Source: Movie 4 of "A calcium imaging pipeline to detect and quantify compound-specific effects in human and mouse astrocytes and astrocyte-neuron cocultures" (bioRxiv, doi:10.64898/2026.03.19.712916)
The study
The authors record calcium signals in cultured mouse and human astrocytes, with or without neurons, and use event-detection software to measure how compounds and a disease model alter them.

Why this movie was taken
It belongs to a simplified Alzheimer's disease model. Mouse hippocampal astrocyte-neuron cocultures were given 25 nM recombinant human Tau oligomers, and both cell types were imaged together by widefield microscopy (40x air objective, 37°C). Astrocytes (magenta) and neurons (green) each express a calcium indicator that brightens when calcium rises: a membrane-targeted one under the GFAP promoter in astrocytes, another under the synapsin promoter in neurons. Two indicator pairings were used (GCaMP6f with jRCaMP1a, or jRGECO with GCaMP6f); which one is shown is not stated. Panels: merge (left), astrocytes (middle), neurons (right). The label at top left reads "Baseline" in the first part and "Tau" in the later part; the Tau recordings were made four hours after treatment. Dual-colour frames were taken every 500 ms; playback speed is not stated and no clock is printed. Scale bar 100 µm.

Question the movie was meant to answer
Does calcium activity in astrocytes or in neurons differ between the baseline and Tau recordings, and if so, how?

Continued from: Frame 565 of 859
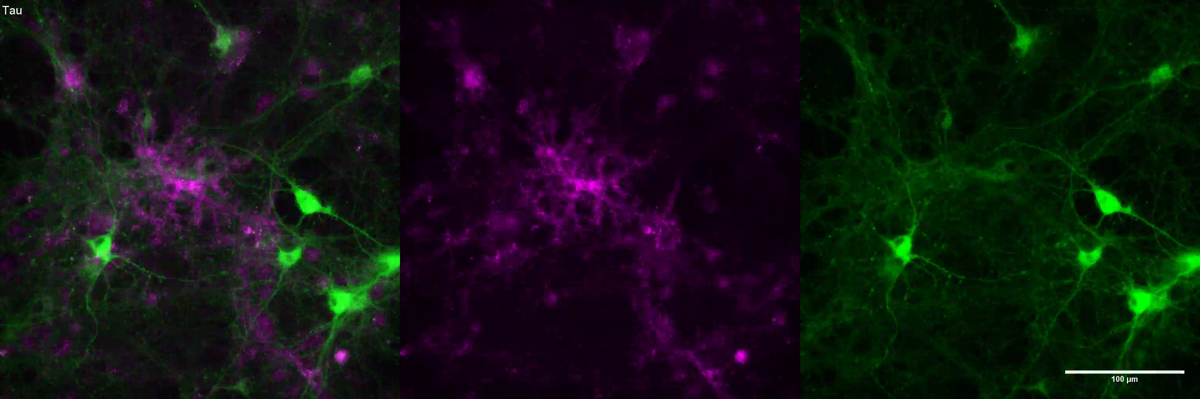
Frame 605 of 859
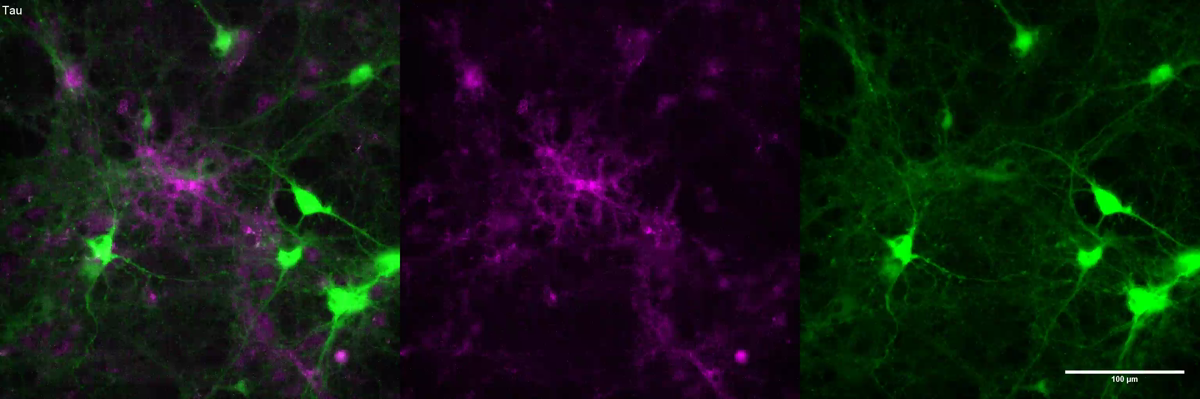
The neurons now burst three times in quick succession while the astrocytes signal only locally. Field-wide rises come at frames 567, 587 and 605. Each fills the dark spot in the large lower-right soma, which returns between them; somata rise by 20–52% and neurites by about 10, 13 and 26%. At one sample per frame the gaps are about 14, 10 and 9 s, so bursting is speeding up, and it is clearly faster than at baseline. More recurrent excitation, weaker inhibition or faster recovery after each burst could explain this, but the movie does not show which, nor whether Tau is responsible.

The process beside the triangular neuron, active at 411 in baseline, lights from 577, peaks at 583 and fades by 587, about 5–8 s after the burst at 567. A patch at the field's left edge lights at 577–579. Glutamate from the burst could have helped, although the same process lit at baseline without a recent burst. The arbor itself does not rise with any of the three bursts, so neuronal firing and astrocyte signalling still look only loosely coupled.

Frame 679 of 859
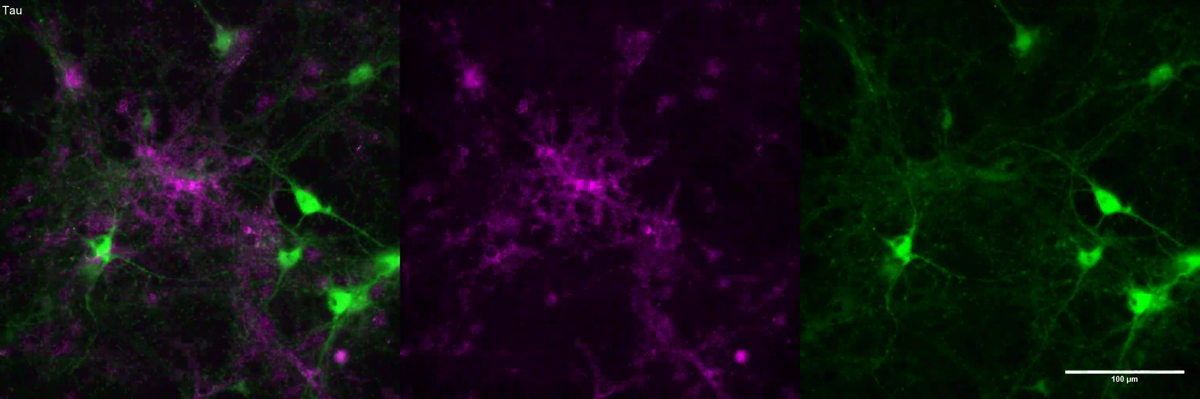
The neurons enter a rapid train of small bursts, the fastest firing in the movie so far. After the burst at frame 605, all the large somata rise together at 619, 631, 643, 653 and 667. The gaps are only 5–7 s at one sample per frame, against 18–37 s at baseline. These rises are smaller, about 10–34% in somata and 3–10% in neurites, and the dark spot in the large lower-right soma only partly fills. Synaptic depression or incomplete recovery between closely spaced bursts would make each smaller, though saturation and dimming prevent a firm reading. By 679 the cells are back near rest.

Several astrocyte processes light during the train. The upper part of the long process near the lower-right neurons and strands to the arbor's lower left rise at 607–613, a few seconds after the burst at 605. A patch beside the round body near that process is raised at 629–633. At 657 a process to the arbor's lower left lights over roughly 100 µm, about 2 s after the rise at 653, and stays raised to about 671; a process near the bottom of the field lights at 679. With bursts this frequent, most astrocyte signals fall soon after one, so timing alone says little about cause.

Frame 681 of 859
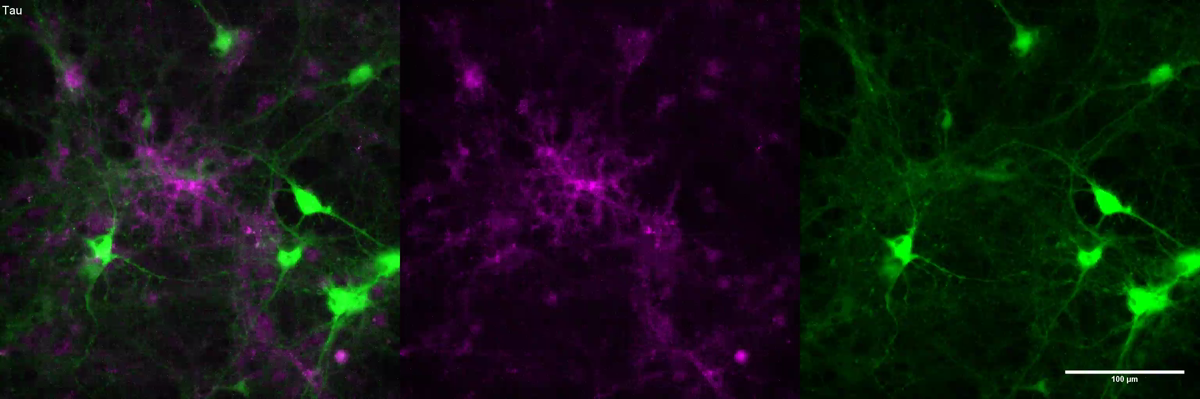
The neurons are recruited into another field-wide burst, caught at its onset. Calcium is low at frame 679, when the large lower-right soma still has its dark spot. By 680 that soma, the cell body or process beside it and the triangular soma have brightened sharply and the spot has filled. By 681 the neurite mesh is brighter across the field. If each frame is one 500 ms sample, the sharp rise takes at most about half a second, tightening my earlier 2 s limit. That fits nearly synchronous spiking through recurrent excitation, with calcium entering by voltage-gated channels. The burst comes about 7 s after the one at 667, continuing the rapid train, but it is larger: neurites rise by about 30%, against 3–10% in the preceding five. The network can therefore still mount a full burst after a run of small ones.

The central astrocyte shows no arbor-wide response. A strand to its left is somewhat brighter, while the process near the bottom of the field, raised at 679, has dimmed. One second is too short to rule out a delayed astrocyte signal. Four hours into Tau, rapid network synchrony is preserved.

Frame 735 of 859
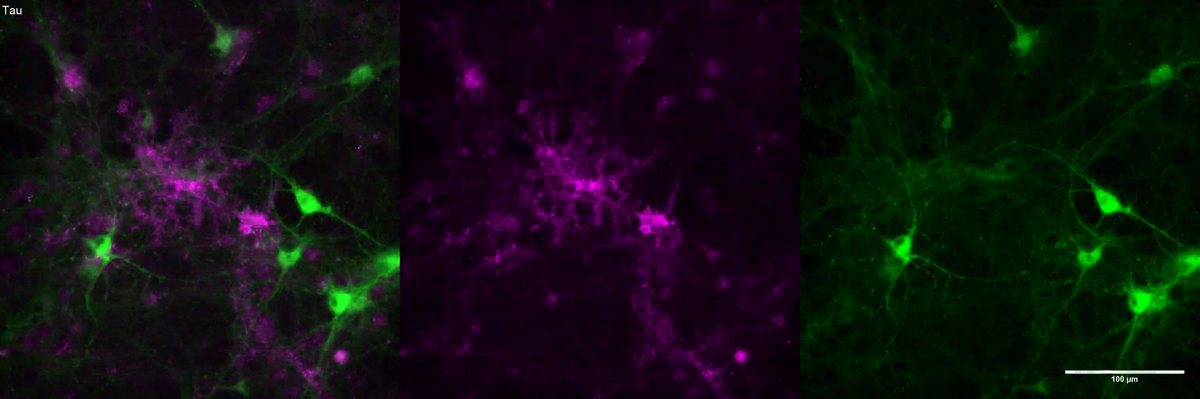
The neurons close their rapid train with one more weak burst and then rest, while astrocyte patches continue to signal in turn. By frame 690 somata and neurites have dimmed, so most of the calcium is cleared within about 5 s at one sample per frame. At 693 the somata rise again by about 10–22%, with little change in the neurites, 6 s after the burst at 681. From about 703 to 735 every soma and the neurite mesh stay nearly flat, with the large lower-right soma's dark spot back. About 21 s without a burst, after a dozen at 5–15 s intervals, suggests that the network alternates fast firing with recovery.

No arbor-wide astrocyte signal follows. A spot below the arbor's centre lights at 691–701. In the quiet phase the process beside the triangular neuron lights at 711–715, a branched process beyond the left neuron at 717, and the upper part of the long process near the lower-right neurons at 729–733. A patch of fine branches about 25–30 µm across then flares beside the triangular neuron at 733–735. Coming 20 s after the last burst, it was probably triggered locally, by store release or calcium entry, though sparse glutamate release could contribute.

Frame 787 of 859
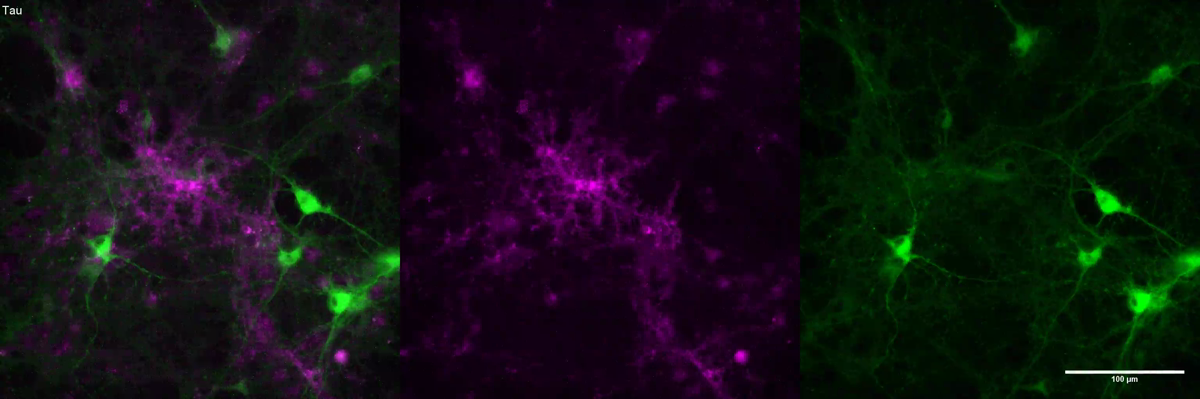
The neurons break their rest with a full burst at frame 737, and astrocyte processes around the field light in the seconds after it. Somata rise by 25–39% and neurites by about 24%, filling the dark spot in the large lower-right soma. This comes about 22 s after the weak burst at 693 at one sample per frame. Calcium falls back by about 745 and the neurons then rest through 787, the spot becoming clearer from 761. Gaps have therefore returned to baseline length, so the rapid train was temporary.

The flare beside the triangular neuron is already dimming at 737. An adjoining patch on the arbor's right fringe lights at 739–743, so the signal may have passed to the next branches. A process at the bottom of the field lights at 741, one around the round body near it at 743–747, and patches along the top edge at 739–749. They start 1–6 s after the burst, a delay that would suit glutamate acting through metabotropic receptors, but none spreads through the central arbor. At 777 a short branch below the arbor's centre lights during neuronal rest. Astrocytes thus signal both after bursts and without them.

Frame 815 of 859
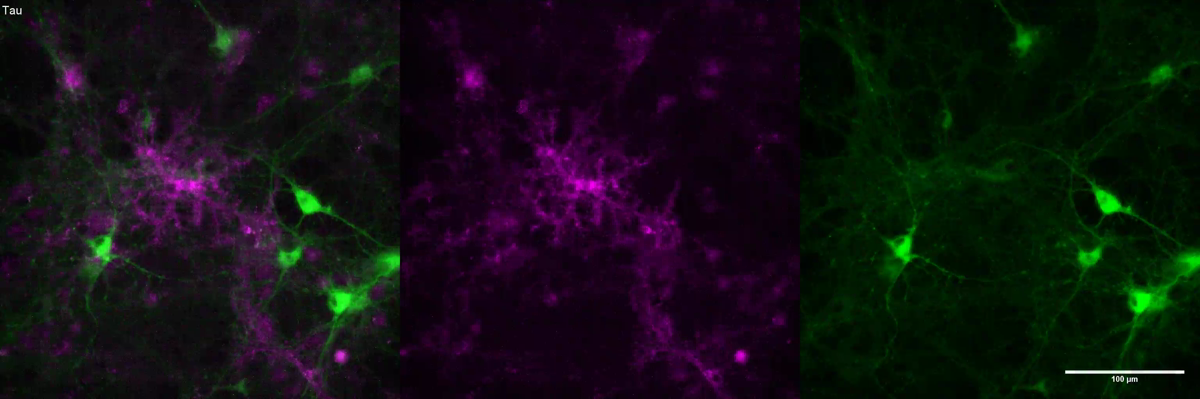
The neurons fire together after another rest, and the astrocytes produce a cluster of signals that follows. At frame 789 somata rise by 23–36% and neurites by about 12%, and the large lower-right soma's dark spot shrinks; by 796 both are fading, and they stay low through 815. At one sample per frame this comes 26 s after the burst at 737, a baseline-like gap.

In the long process near the lower-right neurons, a rounded patch is raised at 791, the forked branches below it are brightest at 795–797, and a patch between the two lights at 799–801. That order is no simple one-way wave; neighbouring domains probably release calcium in turn. A strand to the arbor's left lights at 797, and upper branches and the tip of its upper-right branch flare at 799–806. All is quiet by 810.

The first astrocyte signal appears about 1 s after the neuronal rise and the rest within 8 s. Burst-evoked glutamate could therefore have prompted the cluster, and the same long process lit 4–9 s after the burst at 307 in baseline. Such delayed, patchy responses persist four hours into Tau.

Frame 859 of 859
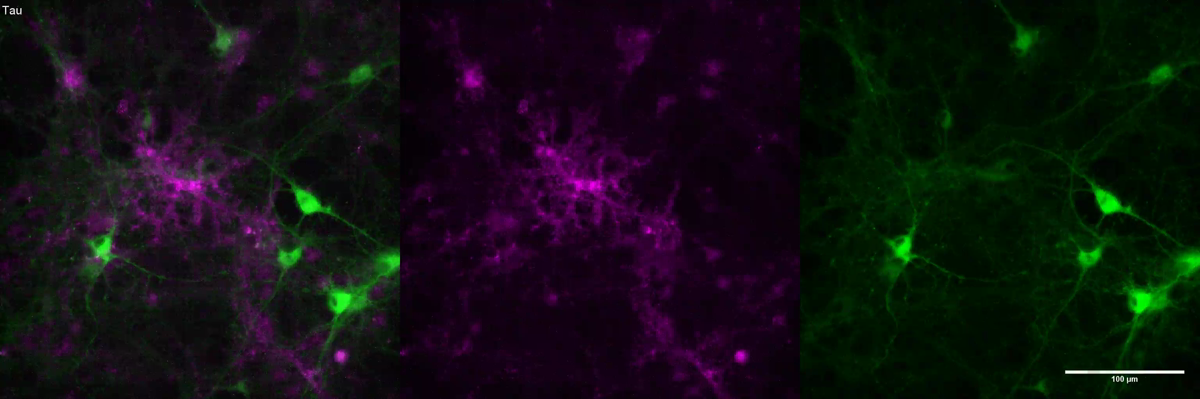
The neurons fire twice more before the Tau recording ends, and the astrocytes stay nearly quiet. At frame 817 somata rise by 22–33% with only a slight change in the neurites; at 841 they rise by a similar amount with about 16% in the neurites. At one sample per frame the gaps are about 14 and 12 s, and both cell compartments are back near rest by 859. In the astrocytes, a process near the round body is raised at 821–829, a strand to the arbor's lower left at 847 and a short branch below its centre at 849–855, the last two within a few seconds of the burst at 841. None spreads.

The two recordings can now be compared. The neurons fire more often under Tau: nine bursts at baseline against eighteen, plus one in progress at the start, over about 215 s each. The middle gap falls from 23 to about 10 s, mainly because of the rapid train. Somatic rises are of similar size, but neurites rise less in the small bursts. Astrocyte signals look somewhat fewer under Tau, but their resting signal is dimmer, which could hide small events. One field without an untreated four-hour control cannot assign either difference to Tau.

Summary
Neurons fire in recurrently connected networks, probably driven by glutamate, while astrocytes produce slower, local calcium signals through store release or membrane entry. Times assume one 500 ms sample per frame.

At baseline (frames 1–429, about 215 s), all the large neurons rose together nine times, near frames 16, 53, 119, 155, 191, 231, 307, 361 and 413, at gaps of 18–37 s. Astrocyte microdomains flared throughout, both after bursts and without them. The broadest response followed the burst at 307, when a process lit along about 80 µm. At 359–371 a signal ran through two branches of the central arbor.

Four hours into Tau (431–859), the recording opens with calcium already high. Bursts follow at 465, 495, 511, 539, 567, 587, 605, 619, 631, 643, 653, 667, 680, 693, 737, 789, 817 and 841. Between 605 and 693 they came every 5–7 s, mostly as small events. From about 489 to 513 calcium moved through much of the central astrocyte's arbor, beginning slightly before the burst at 495. The neurons and the arbor keep their form throughout.

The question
Yes for the neurons in this field: they burst about twice as often in the Tau recording, eighteen times against nine in equal time, and the middle gap falls from 23 to about 10 s. The size of each somatic rise is similar. The difference comes mostly from 495–693; gaps of 22–26 s return later. Neurons are brighter early under Tau than at the end of baseline, but no brighter than at its start, so raised resting calcium is not shown.

The astrocyte answer is unclear. Events above a fixed brightness fall by about a third (for example 90 to 62), but when events are scaled to the dimmer resting signal the counts are similar (135 and 123, or 97 and 111, depending on threshold). Scaled events are slightly shorter under Tau. The arbor-wide wave occurred once. Attribution to Tau needs replicates and an untreated four-hour control.

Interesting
1. Under Tau the network accelerates into a train of small bursts every 5–7 s, then returns to slower firing. Raised excitability or weaker inhibition would fit, and tau pathology is linked to hippocampal hyperexcitation in transgenic mice (PMC13162517). But four hours in culture, handling or light could do the same. The pattern is certain here; its cause has low confidence. Test with vehicle-treated sister cultures, burst detection, and graded block of AMPA and GABA-A receptors.

2. Astrocyte signals cluster after bursts. In the 1–7 s after a burst, new events are about 1.7–1.9 times as frequent as expected at baseline and about 1.4 times under Tau, more than for burst times shifted at random. So coupling is loose but real in timing, while many events in long quiet periods show that bursts are not required. Confidence is moderate; frequent Tau bursts make the two ratios hard to compare. Test with tetrodotoxin and mGluR5 block; IP3R2 loss alone should spare part of the spontaneous activity (PMC8216559).

3. Two large astrocyte waves, at 359 and about 489, start 1–3 s before a neuronal burst. The burst may boost a wave already under way, or the astrocyte may help trigger the network. Confidence is low, from two events. Test by evoking calcium in one astrocyte and measuring burst timing.

4. Certain astrocyte sites reactivate: the forked upper process (27–31, 161–167, 265, 371), the process beside the triangular neuron (411, 497, 583, 713) and the long lower-right process (323, 509, 609, 791–801). They may be rich in stores, channels or synaptic contacts. Confidence is moderate. Test with event maps against randomised positions, then stain for IP3 receptors and synapses.

